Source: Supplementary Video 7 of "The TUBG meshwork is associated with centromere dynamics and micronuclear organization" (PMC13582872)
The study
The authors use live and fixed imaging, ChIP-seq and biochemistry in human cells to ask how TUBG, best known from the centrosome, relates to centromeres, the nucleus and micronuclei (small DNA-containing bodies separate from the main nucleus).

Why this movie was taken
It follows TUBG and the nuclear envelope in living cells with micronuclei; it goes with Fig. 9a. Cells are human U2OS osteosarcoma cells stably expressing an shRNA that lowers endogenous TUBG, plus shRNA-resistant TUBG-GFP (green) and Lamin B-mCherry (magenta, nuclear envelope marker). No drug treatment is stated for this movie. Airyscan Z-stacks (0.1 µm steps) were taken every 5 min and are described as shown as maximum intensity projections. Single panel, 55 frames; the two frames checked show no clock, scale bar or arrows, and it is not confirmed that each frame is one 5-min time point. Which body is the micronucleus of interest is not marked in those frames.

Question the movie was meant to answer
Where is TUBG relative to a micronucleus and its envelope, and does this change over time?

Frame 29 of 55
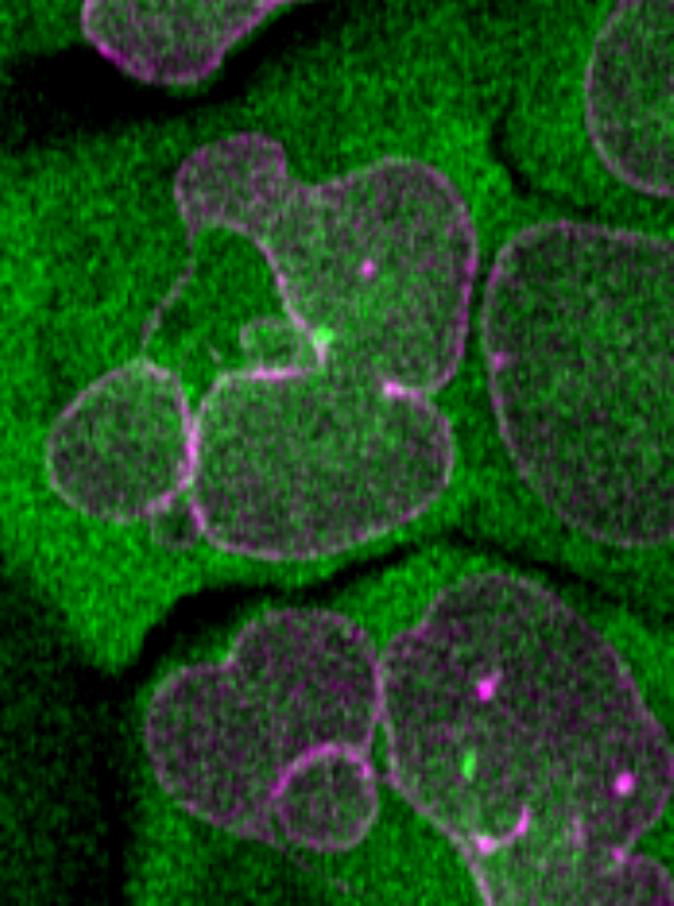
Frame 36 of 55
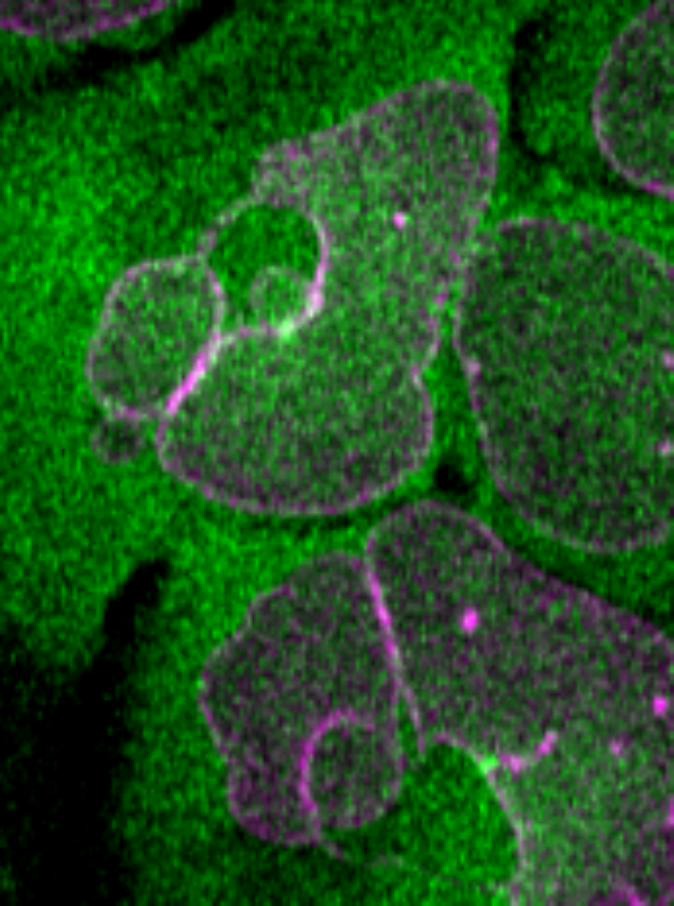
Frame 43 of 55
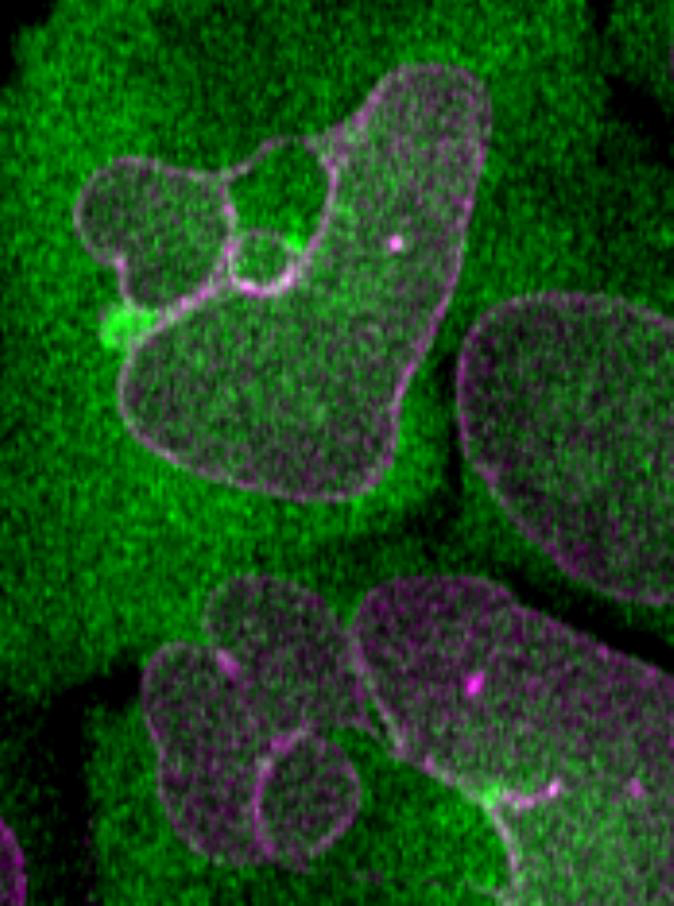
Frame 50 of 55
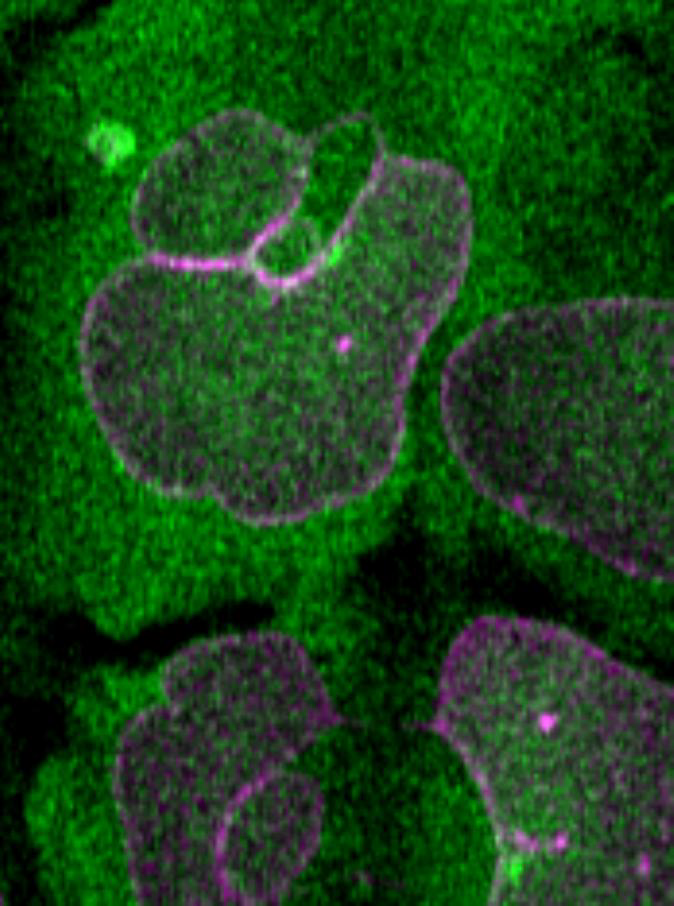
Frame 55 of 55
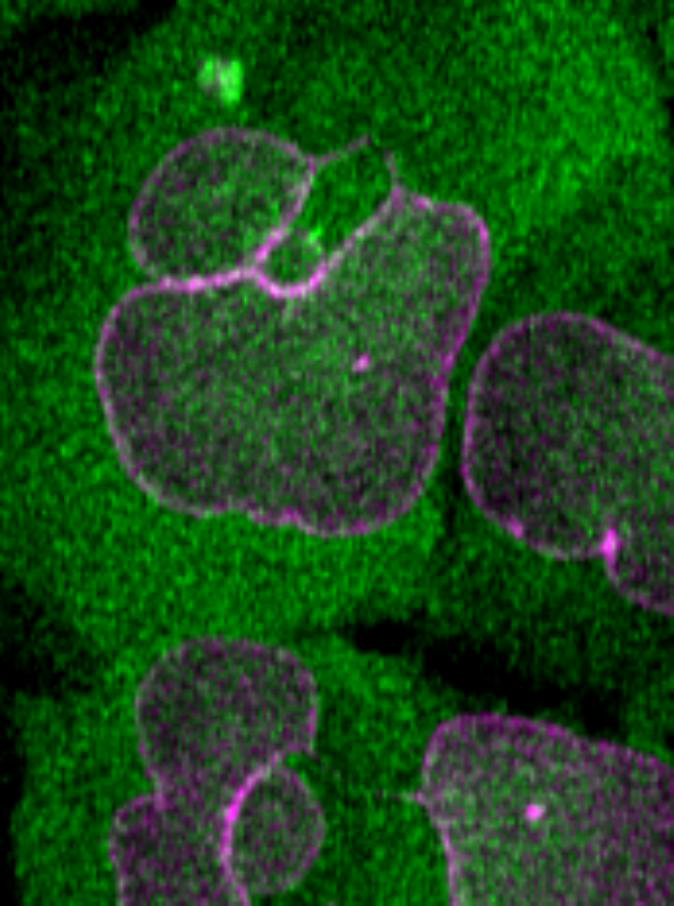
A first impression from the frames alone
TUBG fills a micronucleus-like body above the cytoplasmic level before its Lamin B ring is lost. Frames show a ringed, TUBG-poor body to frame 39, TUBG entry in frame 40, and by frames 41 to 42 TUBG well above the surrounding cytoplasm, while a Lamin B ring, incomplete in places, can be traced to frame 45. Leakage alone would only equalise TUBG, so retention on contents is inferred. The order separates barrier failure from lamina disassembly. A sudden gain of import or binding inside an intact envelope is the main alternative, and there is no DNA or membrane-integrity marker. Some change in this body may be what the authors meant to show; the order and the excess deserve measurement.

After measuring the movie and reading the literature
Gamma-tubulin suddenly fills one small micronucleus-like body
In one living cancer cell, a small extra nucleus-like body that had held less gamma-tubulin than its surroundings filled within one frame to more than the surrounding level, and a few frames later its lamin shell was replaced by signal inside, which looks like a burst micronucleus, although bursting itself was not tested.

What could not be tested comes first. This movie has no membrane-integrity or NLS reporter, no DNA marker, no free-GFP control and no Z-stack. Fig. 9a is not available in the session. Rupture, binding, and even the body's identity as a micronucleus are therefore inferred.

What is seen, in one body: a small Lamin B ring beside the rounded small nucleus can be followed through most of the movie. In all 20 frames sampled from 3 to 39 its core held less TUBG-GFP than nearby cytoplasm (0.51-0.80). In frame 40 the ratio jumped to 1.41, then 1.74, and it was 1.89-2.80 in frames 42-55. Cytoplasm and main nucleus did not rise, so brightness scaling does not explain it.

The order holds in part. At frame 40 the ring was almost complete (15 of 16 sectors); it was variable to frame 45 and gone by frame 48. But Lamin signal in the core had already risen in frames 40-41, so reorganisation may have begun with filling. Lamin B is redistributed rather than clearly lost: its total is 76k in frame 34 (4 free sectors only) and 60-87k in frames 48-55, with the peak moved to the centre.

Video 8 gives one similar fill. Green appears in edge patches in frame 7 and fills the body by frame 9, with more Hoechst and PCNA-chromobody signal, and crosstalk does not explain it. However, that body was close to cytoplasmic TUBG beforehand, so it repeats the accumulation, not the loss of exclusion. Its roughly fivefold Hoechst gain is more than compaction should give.

Rupture with retention remains the best explanation (about 65%). Leakage alone can only equalise concentrations, and the body exceeded cytoplasm in its first filled frame. Sudden gain of cytoplasmic cGAS on rupture is known, and the authors' group reports a TUBG DNA-binding domain. Recruitment through a working envelope is the main rival.

The accumulation itself is the authors' result: they describe a focus at the envelope, then enrichment there, then the interior. Here the first filled frame is brightest in the middle, which does not support that order in this body, although 5-min sampling could miss it and Video 8 starts at the edge. Their times do not match frames 39-43 if frame 1 is 0 min. Not found in the passages read: the excess over cytoplasm, the Lamin shift and rupture.

Overall: a genuine single event plus one partial repeat, best read as a familiar process with gamma-tubulin as a possible new participant.

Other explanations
1. Regulated import or recruitment through an intact envelope, close to the authors' description: about 20%. For: the ring is largely present in frames 40-45; TUBG has a reported NLS; Video 8 gains PCNA-chromobody, and its body shows no exclusion first. Against: abruptness after tens of frames, no change in the main nucleus, later ring loss.
2. Autophagic or lysosomal engulfment, or a TUBG shell over the body in projection: about 10%. For: lobed TUBG in frames 43-55, projected images, no Z-stacks. Against: centre-weighted at frame 40, and it moves with the body to frame 55.
3. Centrosome lying over the body: about 3%. Against: green area of about 1400-2100 pixels from frame 41, persistence; Video 8 shows compact centrosome-like bodies apart from the filled one.
4. Scaling, bleed-through or splice: about 2%. Against: flat cytoplasm and nucleus at the switch, red about 2 over cytoplasmic green of 100-168.

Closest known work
Nearest opened: PMC13582872 (source, opened in part), same movie, TUBG accumulation at and in micronuclei; left as new are the measured excess over cytoplasm, the later Lamin shift and the rupture reading (inferred).
PMC10837050 (opened, passages): cGAS accumulates in micronuclei on abrupt rupture, rare in interphase. Same: sudden gain of a cytoplasmic protein. Differs: cGAS, not TUBG.
PMC11445188 (opened, passages): laser rupture of micronuclei and BAF recruitment; rupture generally irreversible. Differs: induced, no TUBG found.
PMC8605325 (opened, passages): lamin B1, lamina gaps and micronucleus stability. Differs: no TUBG found.
PMC8080619 (opened, passages): review of rupture.
PMC11862694 (opened, passages): same group; TUBG DNA-binding domain and Lamin B association. No micronuclei in the passages returned.
PMC9617480, PMC12669966, PMC9894866: abstracts only; lamin C/BAF/cGAS gain, lamin B1 loss in ruptured blebs, rupture permissive but not sufficient for cGAS.
PMC3749778 (Hatch 2013): could not be opened; it may describe lamina collapse.

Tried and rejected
Rejected: display rescaling or splice (cytoplasm and nucleus flat); GFP bleed-through (green-only bodies show almost none); centrosome overlay (size, persistence); clear loss of Lamin B (total about level after bleaching); envelope-first filling in this body (frame 40 is centre-weighted).
Went against my reading: no TUBG exclusion before the fill in Video 8; its too-large Hoechst rise; core Lamin rising already in frames 40-41; only one late pre-event Lamin total; the paper's times not matching this body.
A second small ringed body in the same cell, seen by eye in 28 frames, did not show such a fill. Lamin totals without sector selection were dropped because of neighbouring envelopes. Video 8 body size was not used because the mask threshold changed with frame.

